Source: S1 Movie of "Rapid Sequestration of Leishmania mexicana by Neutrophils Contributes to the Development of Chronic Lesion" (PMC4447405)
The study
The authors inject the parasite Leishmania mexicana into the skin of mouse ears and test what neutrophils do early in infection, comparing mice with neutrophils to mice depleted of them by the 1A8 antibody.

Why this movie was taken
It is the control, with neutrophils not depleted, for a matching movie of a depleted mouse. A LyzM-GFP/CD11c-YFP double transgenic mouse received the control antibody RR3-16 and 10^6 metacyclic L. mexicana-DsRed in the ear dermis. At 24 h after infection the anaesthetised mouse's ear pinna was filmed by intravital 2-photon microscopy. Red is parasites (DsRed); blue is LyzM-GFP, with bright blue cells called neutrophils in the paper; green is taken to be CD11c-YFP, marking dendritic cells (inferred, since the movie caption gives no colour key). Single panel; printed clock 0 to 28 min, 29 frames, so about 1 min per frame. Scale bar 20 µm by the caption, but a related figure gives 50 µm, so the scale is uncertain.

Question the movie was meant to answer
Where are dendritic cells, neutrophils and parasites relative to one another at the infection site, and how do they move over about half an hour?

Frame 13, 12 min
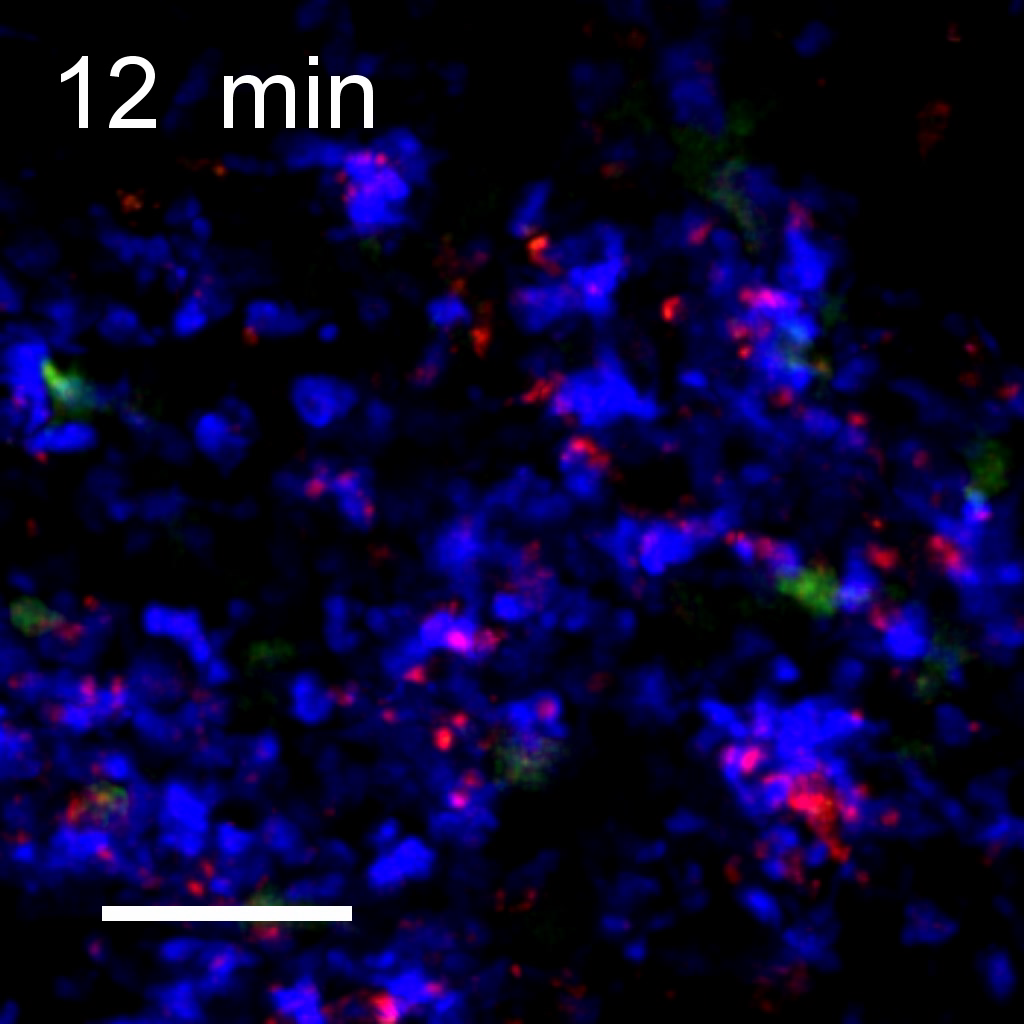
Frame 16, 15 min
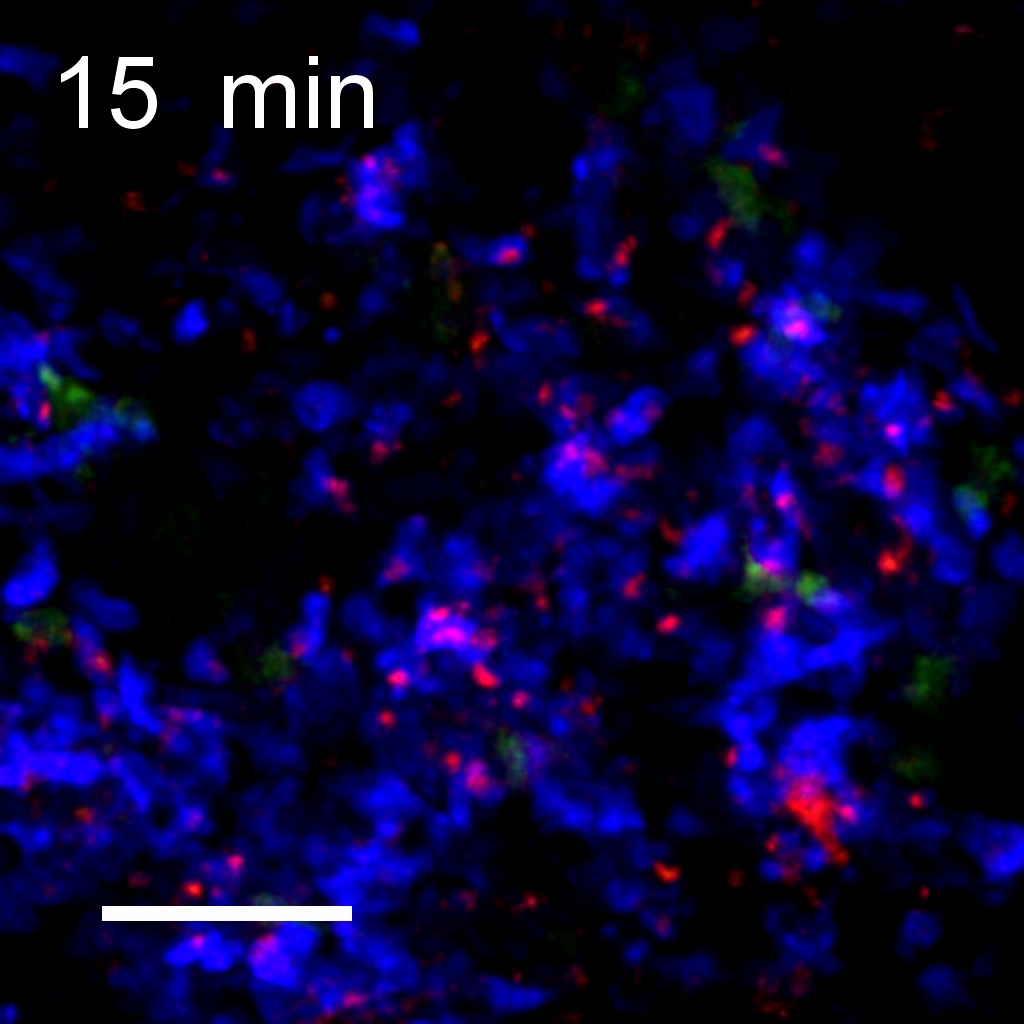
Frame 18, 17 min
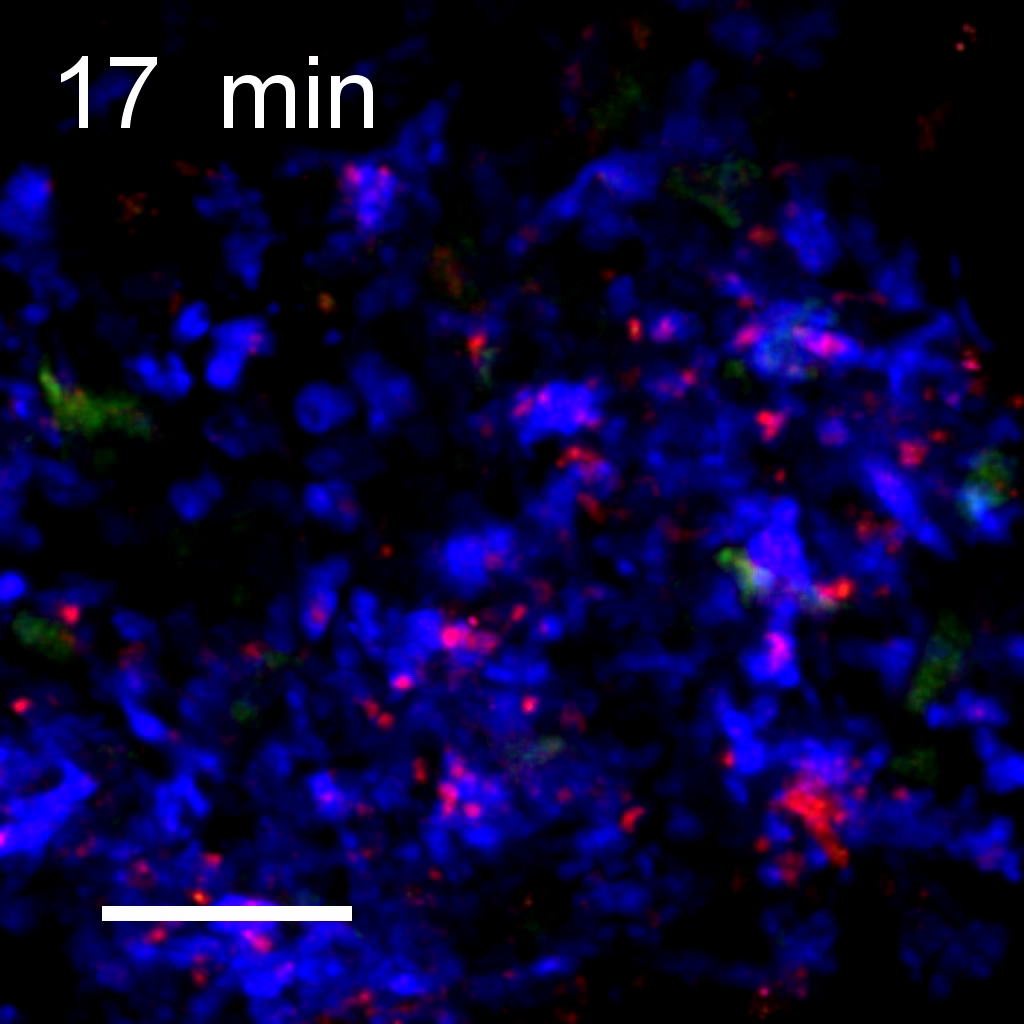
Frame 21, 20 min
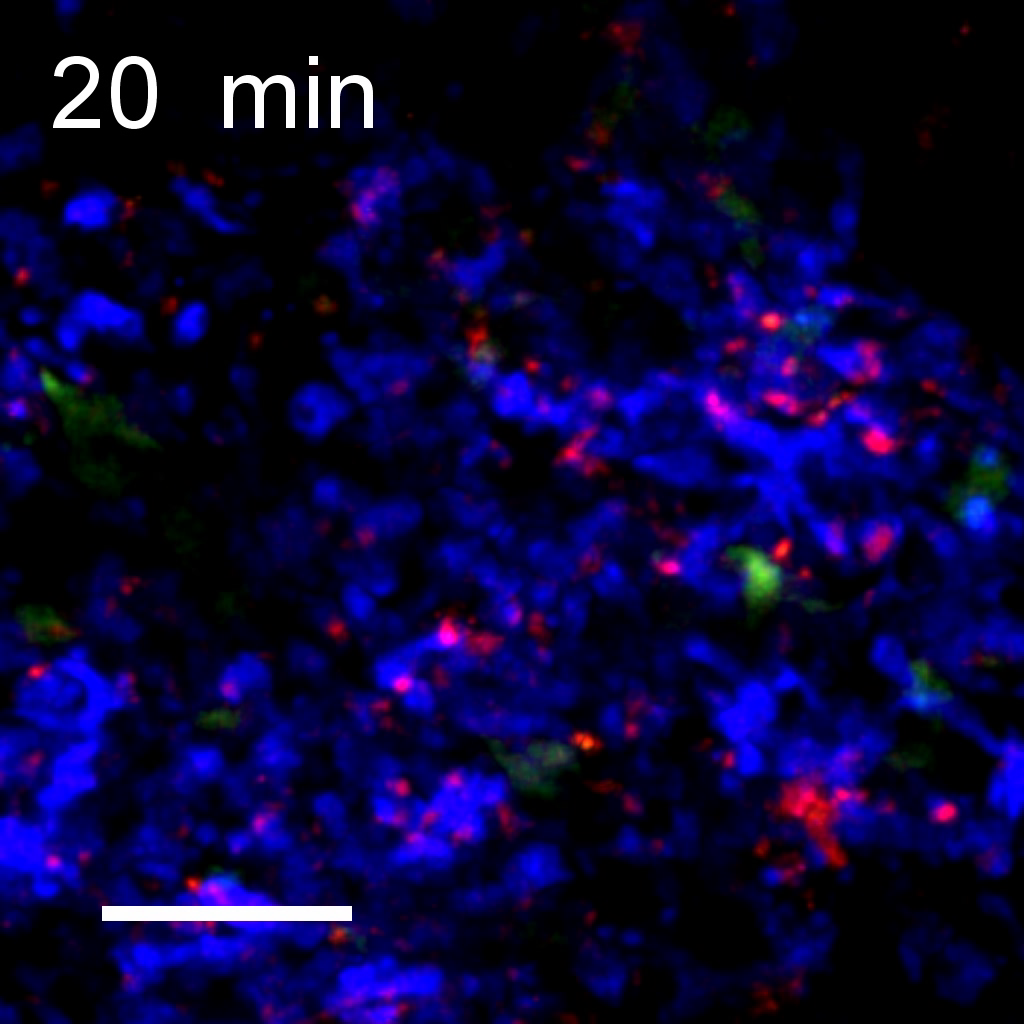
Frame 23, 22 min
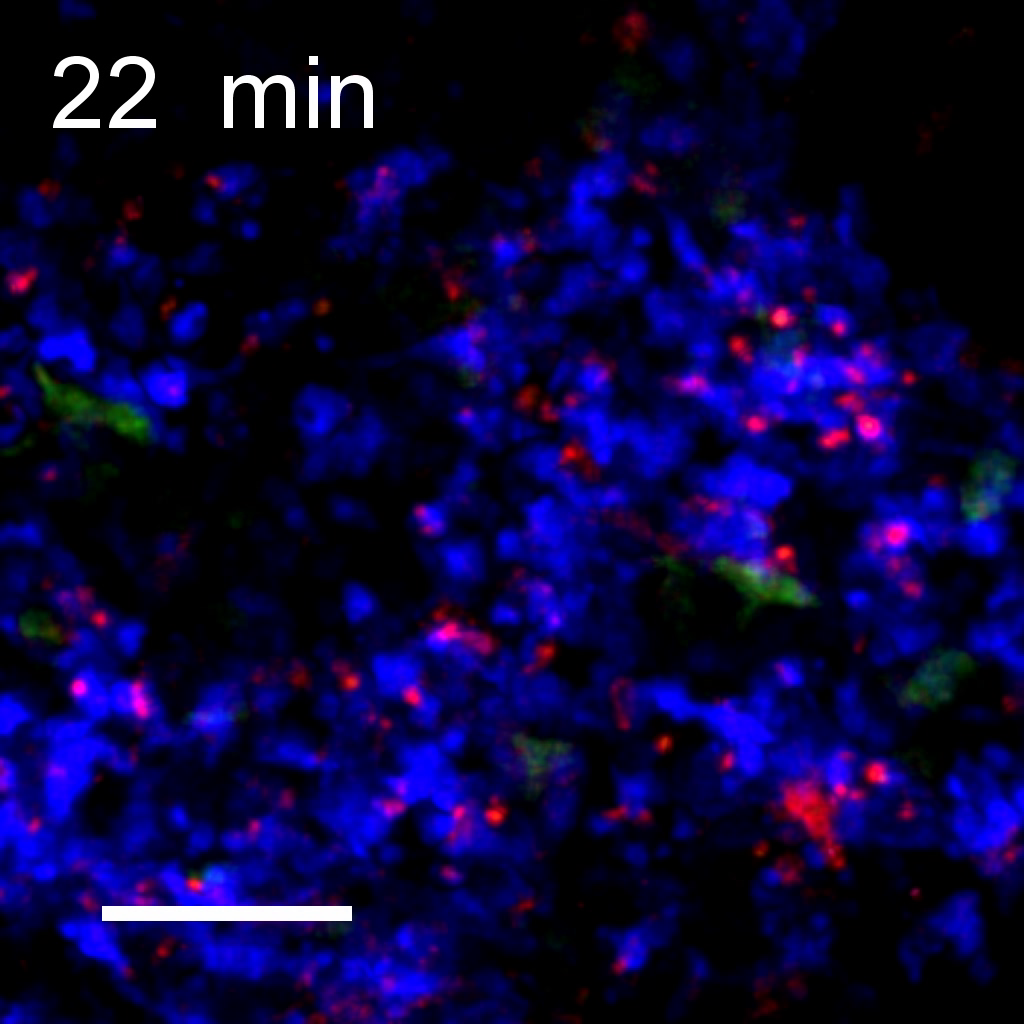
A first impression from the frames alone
A possible dual-reporter cell sits at the core of the LyzM-GFP cluster that grows to the end. Seen: a CD11c-YFP profile is visible at this site at 10 to 11 min. A mixed LyzM-GFP/CD11c-YFP signal then stays at the core while LyzM-GFP cells and DsRed spots collect around it. The crowd at the dense parasite patch, by contrast, rises and falls. Known: monocyte-derived cells can express both LyzM and CD11c. Inference: this cell could be a hub that holds neutrophils and parasites, or an infected monocyte becoming DC-like. The LyzM-GFP cells may instead simply lie over a DC.

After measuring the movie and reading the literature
Overlapping cells mimic a two-colour hub cell
In parasite-infected mouse skin, the apparent two-colour cell in one growing immune-cell crowd is best explained as a dendritic cell overlapped by other moving cells, although a dim or patchy two-colour cell cannot be excluded.

First, what could not be tested: the file has one flattened view, so z-separation, spectral unmixing and single-reporter controls are missing. The case concerns one crowd in one movie.

The crowd is real. LyzM-GFP signal near the site grows from 0.66 to 2.12 times the field average, and parasite signal gathers there too. A YFP profile persists in pieces. The crowd at the dense parasite patch peaks at frame 12 and mostly recedes. Calling all blue cells neutrophils goes too far: S3 Fig shows a large LyzM+ Ly6G-negative population at infected sites.

The dual-reporter reading is not supported. A cell making both proteins should show them in register. In the core they match in only 10 of 29 frames (r -0.04), no better than blue taken from elsewhere in the crowd (p=0.61), and none of 7 YFP objects in this movie shows clear register. Blue under the YFP swings from 71 to 179 after frame 10. The edge cell has almost no blue in 4 consecutive frames with steady YFP. An added even cell of 60 grey levels was detected in 16 of 16 frames, but one of 15 was not reliable.

Some evidence goes the other way. At frames 14-18 blue is unusually high under the YFP, a rounded textured blue body lies there, and in 13 of 19 frames little of the YFP lies over dark blue. Negative slopes may mean channels were subtracted before display, which would hide a weak dual cell (inference). I put overlap at 72% and a dim or patchy dual cell at 20%.

In the neutrophil-depleted movie all 10 YFP cells show register, but bleed-through contributes. By blue/green slope, 4 of 10 (0.25-0.31) are probably true dual cells, against 0.06-0.17 in the rest. That fits the rise in MoDCs after depletion, 1.9% to 17.7% of the CD11c+ gate at day 3, and dual monocyte-derived cells already known in this reporter cross (PMC4872227).

The hub is untested as a cause and weak as a correlation. Blue rises before YFP brightens, about 70 px away; YFP cells average the 65th percentile of blue gain here (n=9, p=0.10) and the 48th in S2 (n=9, p=0.82); and a left-edge focus quadruples as its neighbouring YFP cell disappears. Swarming in Leishmania skin is published, with the warning that contacts inside the mass cannot be resolved (PMC7660907). The source paper mentions no such cell or crowd. Single z-planes with unmixing, or flow for both reporters with Ly6G, Ly6C and CD64, would decide it.

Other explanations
1. Dim or unevenly labelled LyzM-GFP+/CD11c-YFP+ monocyte-derived cell under the crowd, about 20%. For: frames 14-18 excess blue, rounded body, many Ly6G-negative LyzM+ cells, probable dual cells in 4 of 10 S2 cells, such cells known in this reporter cross. Against: no registration in the core (10 of 29 frames), variable blue. Below about 30 grey levels not excluded.
2. Bleed-through making the mix, about 3%. GFP into YFP: green falls from 2.2 to about 0.95 as blue rises. YFP into GFP exists (slopes 0.06-0.10 in S2) but core green of about 30 gives only about 2-3 grey levels, not 100-180 (inference).
3. Focus or tissue movement supplying the mixed signal, about 5%: xy drift small; z unmeasured, and field-wide blue rises 1.7-fold.
Separate question, the hub (any YFP cell attracting or holding the crowd), about 10%. For: 1 of 1 core site high in blue and red gain. Against: blue rise begins before YFP brightens; centre offset about 70 px; 9 S1 YFP objects average the 65th percentile (p=0.10; 0.20 without the core) and 9 S2 objects the 48th (p=0.82); a left-edge focus climbs 46 to 192 while the nearby YFP cell disappears by frame 15. Objects were hand-picked and gains are spatially correlated, so this is weak in both directions. Gathering on parasites or damage is the ordinary alternative, untested here.

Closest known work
Nearest: PMC4872227 (opened), LysM-EGFP//CD11c-EYFP mice with glioma; double-labelled monocyte-derived cells in tissue, absent from blood, by two-photon and flow. Same cross and same dual-cell idea; differs in brain tumour, weeks, no parasite or neutrophil crowd. Left as new would be only such a cell at the centre of a Leishmania-site crowd, which is not shown here.
PMC6211768 (opened): CD11c+ Ly6C+CCR2+ monocytes harbour fast-proliferating L. major and pass parasites to recruited phagocytes; no LyzM reporter, no crowd hub.
PMC7660907 (opened): LysM-GFP neutrophils swarm at L. major bite sites; macrophages take up infected neutrophils; single contacts cannot be resolved inside the GFP+ mass. Same crowding and overlap limit; differs in macrophage label and route.
PMC8172142 (opened): review of swarming and DC capture of Leishmania.
PMC8302578 (search listing only, not opened).

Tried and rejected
Raw pixel correlation: near zero, noisy. Moved-mask blue test: no steady excess, but 5 frames (14-18) do exceed, against my reading. Persistent-blue map: core ordinary. Texture correlation with off-frame null, spike-ins, displaced-blue null p=0.61. My first draft treated S2 correlations as proof of dual cells; a check shows they also appear in bleed-only cells, so that was narrowed to 4 of 10 by slope. Off-frame r in S2 is also high (0.15-0.52), because cells there are stationary. Hub test in S1 and S2: no significant excess. The S1 median slope in most YFP objects is negative (-0.12 to -0.24; edge cell +0.09): this could reflect channel subtraction before display, which would hide weak dual signal; not testable without raw data. Clock and bar pixels contaminate some maps and S2 object (289,931); not used.

